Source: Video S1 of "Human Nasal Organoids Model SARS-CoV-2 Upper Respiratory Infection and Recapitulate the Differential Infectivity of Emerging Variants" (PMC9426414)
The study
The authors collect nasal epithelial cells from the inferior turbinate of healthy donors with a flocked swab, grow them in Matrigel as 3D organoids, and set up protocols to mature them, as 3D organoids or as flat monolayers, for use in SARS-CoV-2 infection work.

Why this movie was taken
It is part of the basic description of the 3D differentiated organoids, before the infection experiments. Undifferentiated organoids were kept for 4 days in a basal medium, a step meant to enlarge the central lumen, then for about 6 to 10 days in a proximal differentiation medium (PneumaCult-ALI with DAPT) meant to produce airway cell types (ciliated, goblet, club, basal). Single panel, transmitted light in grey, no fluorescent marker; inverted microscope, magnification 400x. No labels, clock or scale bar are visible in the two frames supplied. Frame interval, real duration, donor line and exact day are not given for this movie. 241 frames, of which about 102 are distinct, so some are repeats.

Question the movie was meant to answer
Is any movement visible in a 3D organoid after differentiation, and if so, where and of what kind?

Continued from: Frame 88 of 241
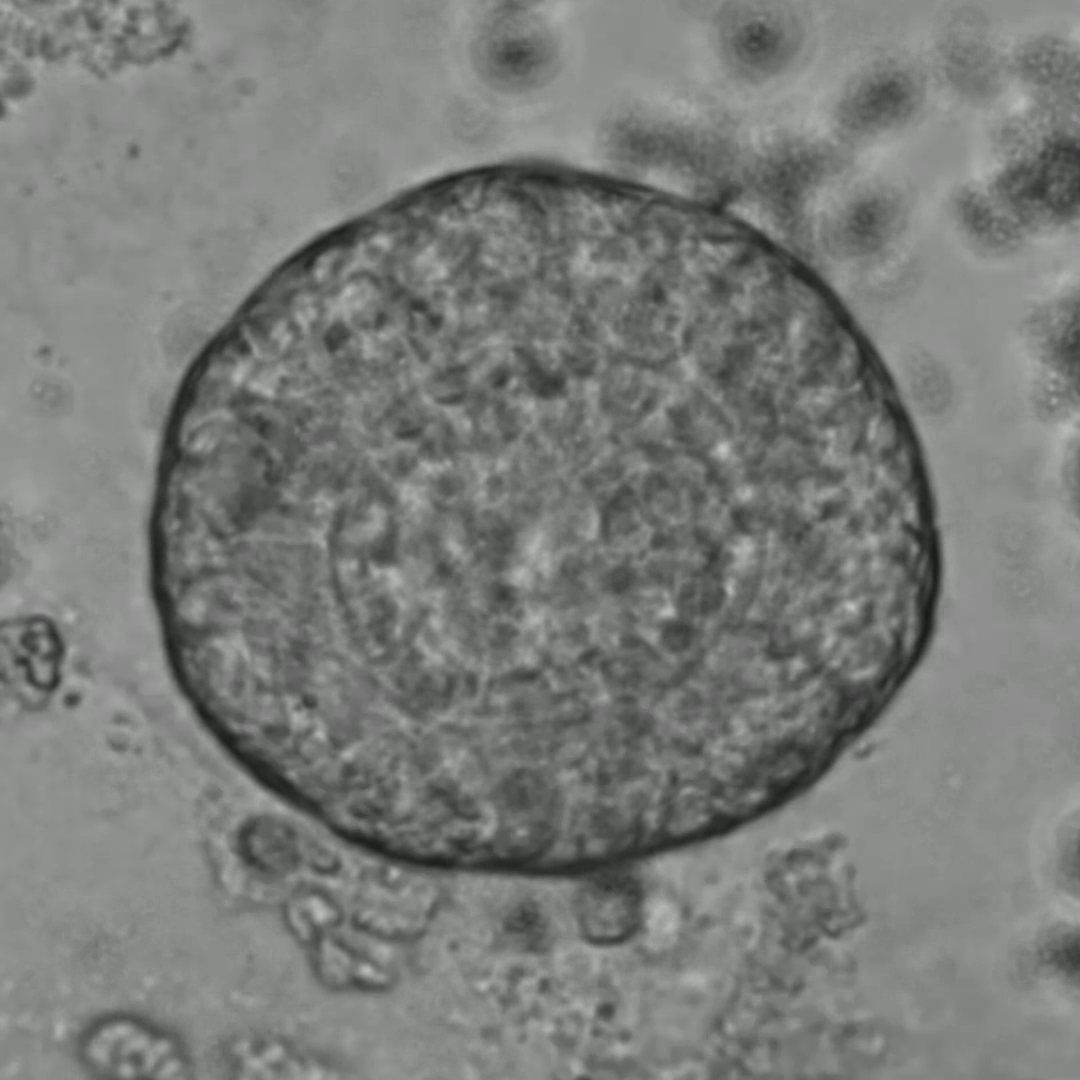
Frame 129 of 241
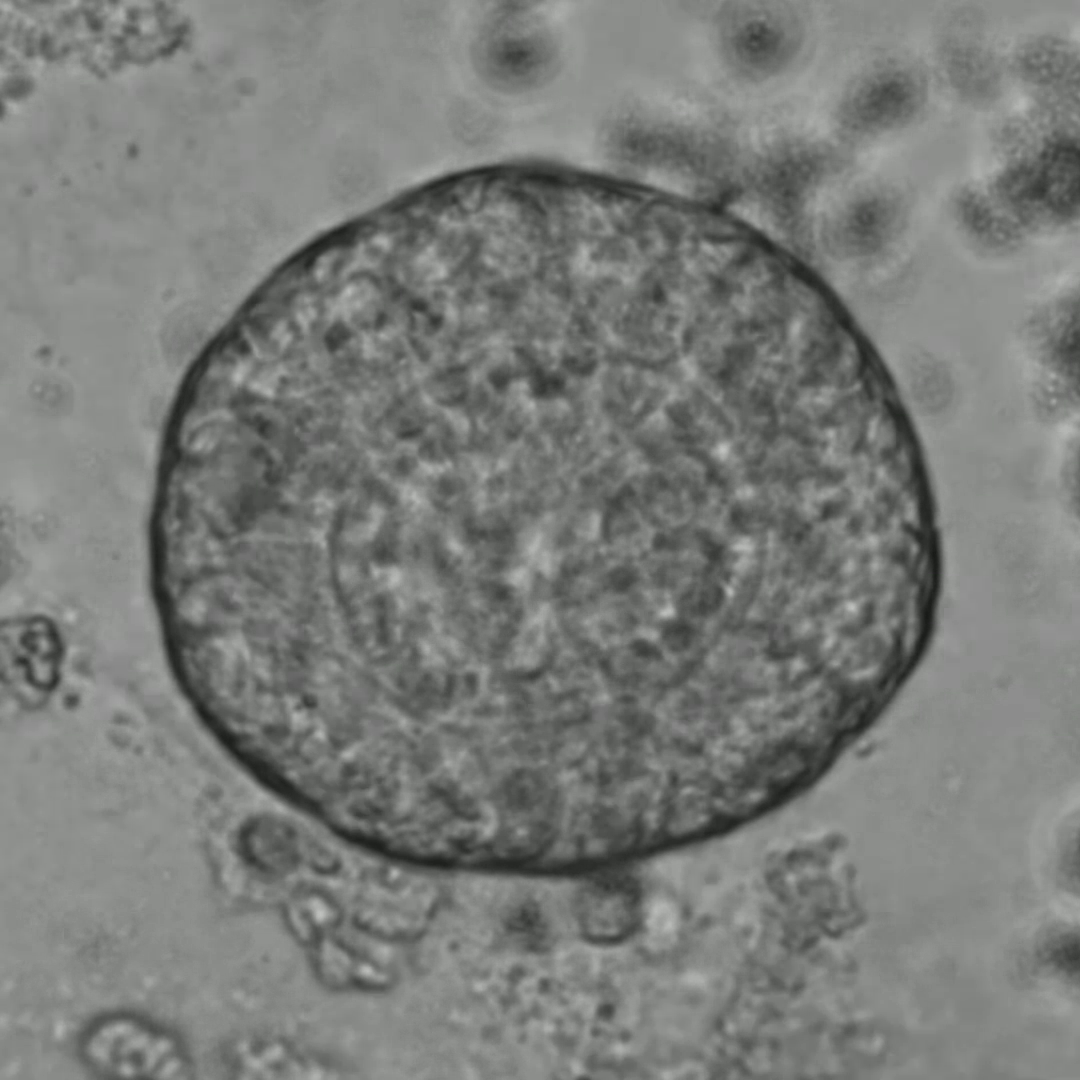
The organoid is in the same working state as before: its luminal contents still swing about fixed sites, with no net transport after many more rounds. The wall, inner arc, upper-margin clumps and central bright patch hold position. The dark body beside the clearest arc is now pale, and a bright triangular form stands below the centre, but both changes come and go within a few distinct images.

These two sites, well apart in the lumen, show no fixed relation: the triangle can be clear when the dark body is pale or when it is well defined. That fits separate patches of ciliated cells, each probably tugging on the material next to it, better than one rigid mucus mass swinging as a whole. The rounded granular mass continues its slow change of texture, so agitation in place does not exclude gradual rearrangement of some contents. Ciliary drive remains an inference, and repeated frames with unknown timing still preclude a beat frequency.

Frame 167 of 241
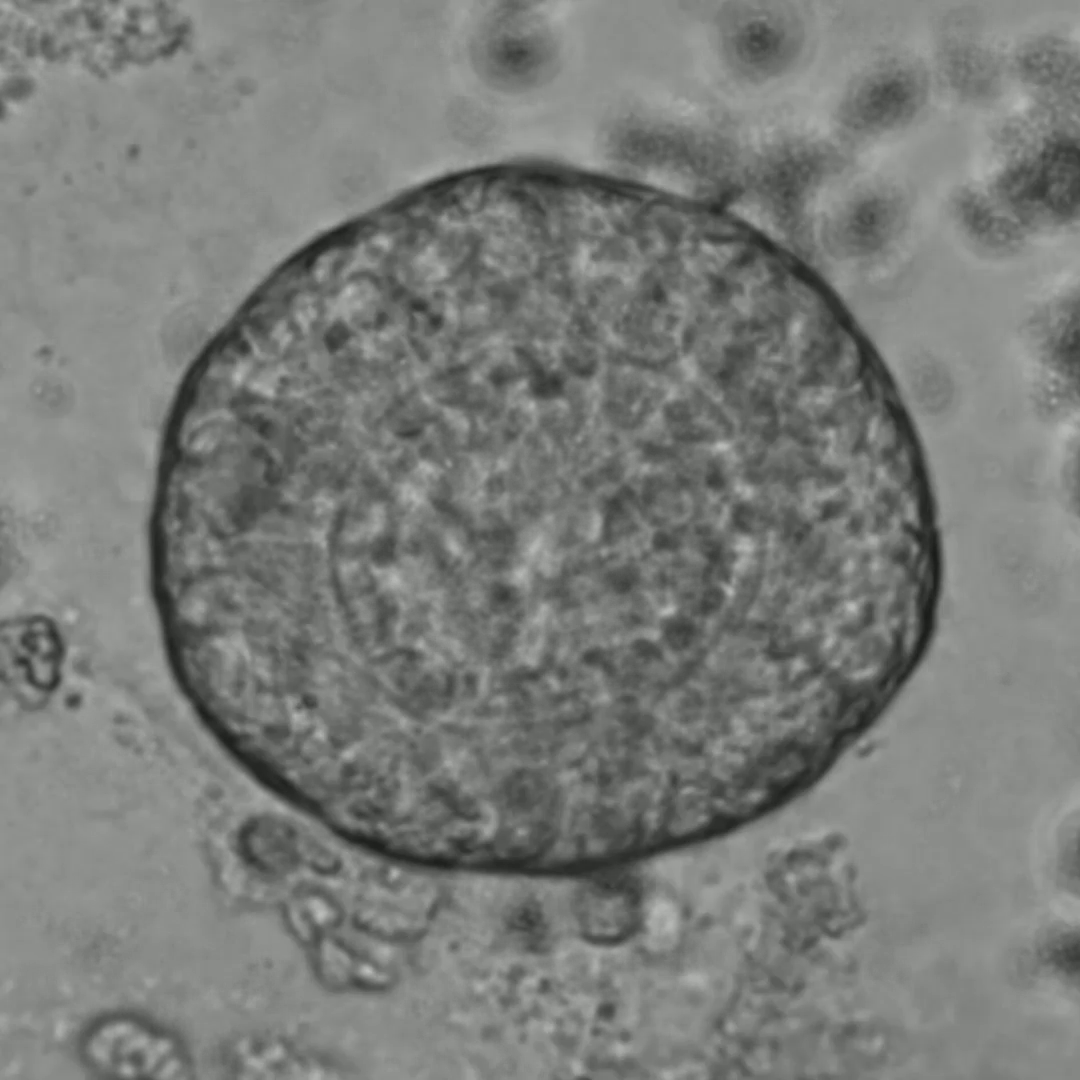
The organoid shows almost no lasting change: after many more rounds it is still agitating its luminal contents about the same sites, without carrying them around the cavity or clearing them. The upper-margin clumps, bright central patch and dark bodies along the lower border keep their places, and the wall, inner arc and outer edge hold still. The grain just below the central patch is darker now, but it also fades and returns within a few distinct images, so it does not show accumulation. The exception is the rounded granular mass, whose outline is less distinct than at the start, while the bright band at its inner edge has slowly strengthened.

Agitation has also become more regular over the second third of the movie: the lumen tends to return toward a similar state after about four distinct images, which the still wall does not do. Most probably, ciliated cells tug locally on soft, partly tethered mucus and cells, and a loosely held piece is being slowly reshaped. The persistence and rhythm of the motion fit active cilia better than settling debris, although cilia and their true frequency remain unresolved.

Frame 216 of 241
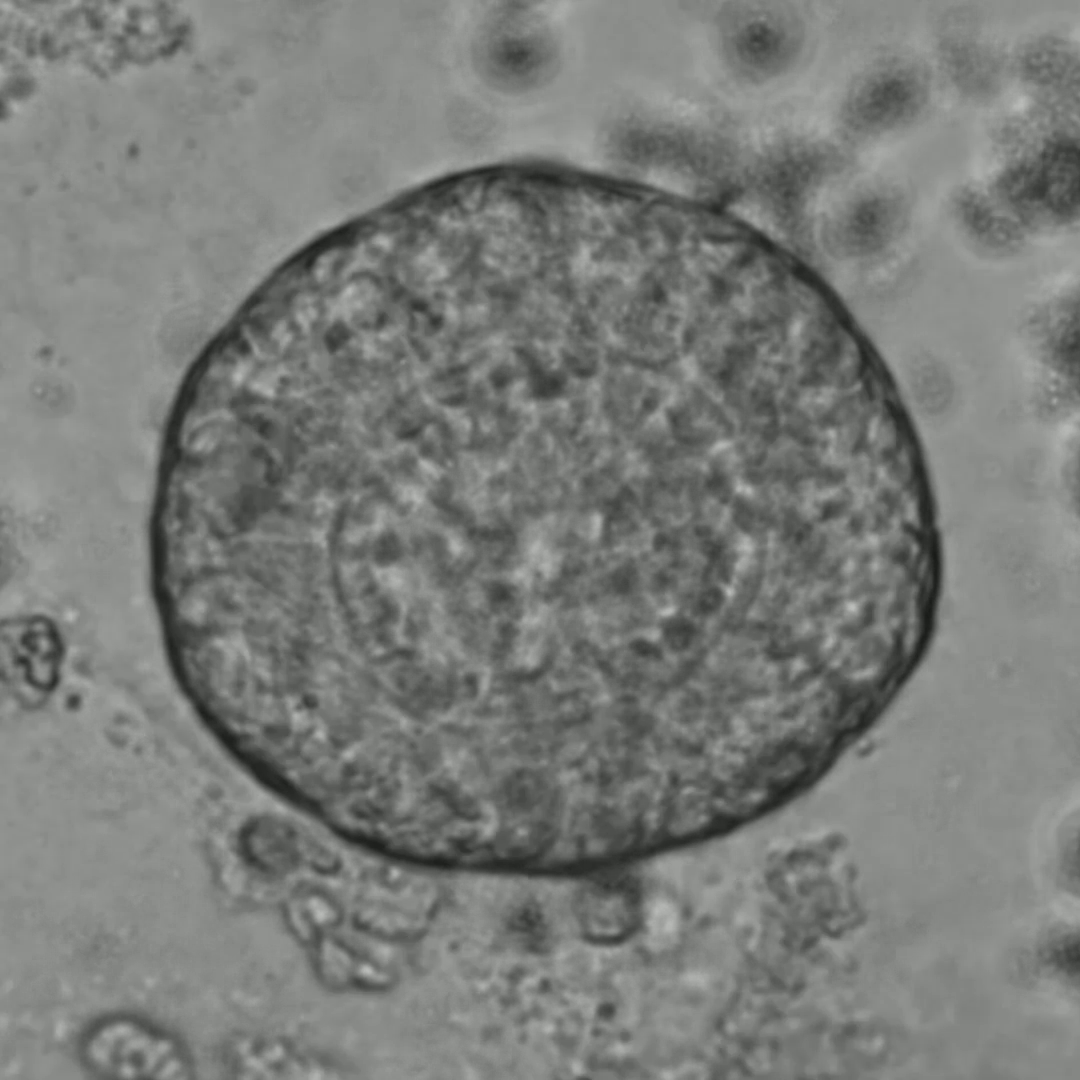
The organoid remains in nearly the same steady state: its lining still agitates the luminal contents throughout the cavity, with no build-up, clearance or circulation. The upper-margin clumps, central bright patch and larger bodies along the lower border keep their sites. A small ring-like body has sharpened beside the inner border across from the clearest arc, but it comes and goes within a few distinct images. Only the rounded granular mass keeps changing slowly: it has lost much of its dark, well-edged form since the start. The wall and outer edge remain still, so the motion belongs to the lumen and its apical border, not to epithelial contraction.

Earlier notes favoured tethered mucus too readily: some flickering grains at fixed sites could be the apical ends of cells above or below focus, with cilia sweeping across them and changing how they refract light. Motion over the whole face of the lumen is what a ciliated roof and floor, seen through the cavity, would add to a ciliated rim. Either reading fits sustained, probably dynein-driven beating in a closed cavity that offers mucus no exit. The cilia themselves, their coordination and their true frequency remain unresolved.

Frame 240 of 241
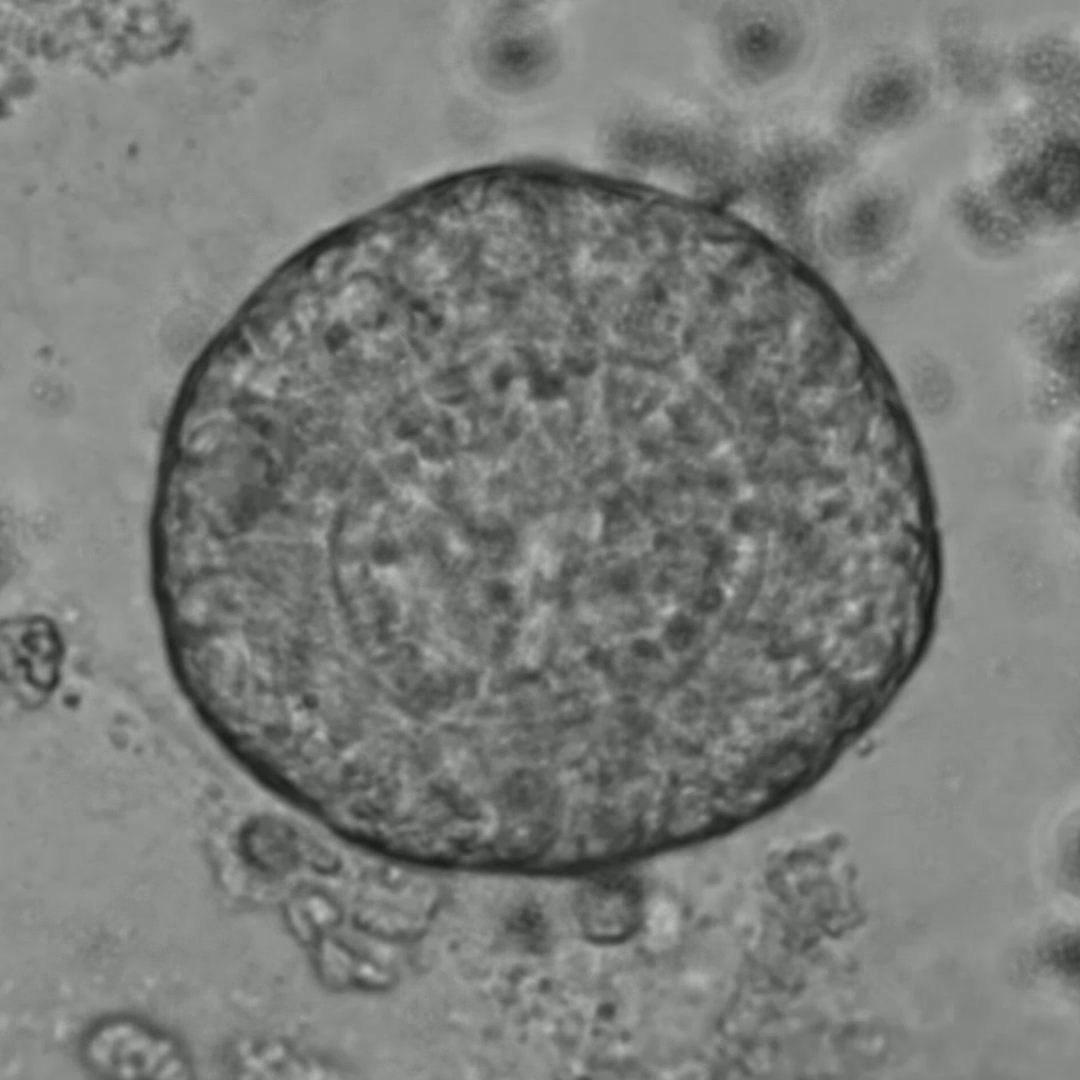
The organoid ends almost as it began: its lining still agitates the luminal contents about fixed sites, with no build-up, clearance or circulation, although the rounded granular mass has slowly lost its sharp form. The dark bodies along the lower border are now a crisp row and the curled form below the centre has dissolved, but that row was just as sharp about ten frames earlier and blurred in between. The upper-margin clumps, central bright patch, inner arc, wall and outer edge hold their places.

Throughout the lumen in this last third, images two steps apart tend to be opposite in phase and images four steps apart similar again. Brownian jostling or settling would not do this; rhythmic forcing would, most probably by dynein-driven apical cilia. So the movement fills the lumen up to its apical border, spares the wall, and is oscillatory. That would suggest functional multiciliated cells, though no cilium is resolved. About four distinct images per cycle is too coarse to describe a stroke, a faster beat could be undersampled to this rate, and without a real time scale the beat frequency stays unknown.

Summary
The nasal organoid is a closed epithelial sphere whose lining appears to agitate its luminal contents continually while barely transporting them. A broad wall surrounds an inner line, probably the apical border; the cavity inside is about half the organoid's diameter. Motion fills that cavity from frame 3 onward, is strongest just inside its rim, and is 10 to 17 times stronger than in the wall. Contents shift to and fro by typically about 0.2% of the organoid's diameter between distinct images. The motion is rhythmic: the lumen reverses after about two distinct images and tends to recur after about four. This is weak in the first third and clear in the last two; the wall lacks it. One slow change is superimposed: the rounded granular mass gradually loses its outline, and the inner contents turn by less than one degree. Motile cilia, bent by dynein, are the likeliest drive. Timing is known only in frames, many repeated.

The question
Yes, movement is visible. It occupies the lumen up to its apical border, as oscillation about fixed sites. The wall does not contract, and the organoid does not rotate; a slight sideways drift is shared with the cells outside. Frames 1 and 8 show the change, frames 49, 167 and 240 show the same sites still occupied, and frames 230, 235 and 240 show a sharp row blur and return. The rhythm argues against thermal jitter, which would not reverse and recur on schedule, and the still wall against general focus change. Ciliary beating is therefore well supported, but no cilium is resolved, and the apparent rate of a quarter cycle per distinct image may be an undersampled faster beat. Without an undifferentiated control, the movement cannot be attributed to differentiation.

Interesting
1. The contents oscillate without visible circulation. In other work, healthy ciliated airway organoids showed directional spin of their luminal mucus over 4 hours (PMC8647008). This movie may be too short to show that, or thick mucus or differently oriented cilia may prevent it. I am sure there is little transport here, but unsure why. Longer recording, injected beads, a mucolytic and basal-body orientation staining would separate these.

2. Motion covers essentially the whole lumen, whereas in the companion movie of a differentiated monolayer it is confined to scattered patches over roughly a fifth to a quarter of the field. Either this lining is more heavily ciliated, or the roof, floor and rim of the cavity add up in one view and moving contents spread the motion. Different parts favour slightly different rates, yet some opposite sectors keep a shared rhythm, so patches may be partly coupled through the contents. Confidence in the coverage is high, in the coupling low, since uneven frame timing could mimic it. High-speed imaging at several depths, then acetylated tubulin, FOXJ1 and MUC5AC staining of the same organoid, would test this.

3. The organoid does not rotate, and its outer surface stays smooth and still. In other work, beating outward-facing cilia propelled apical-out airway organoids in suspension (PMC9089294) and spun some nasal spheroids (PMC5364668), so this fits apical-in polarity, although Matrigel could hold it in place. Confidence is moderate, because the motion also stops at the inner border. Staining for ZO-1, integrin β4 and cilia would show polarity; releasing it from the gel would test the restraint.

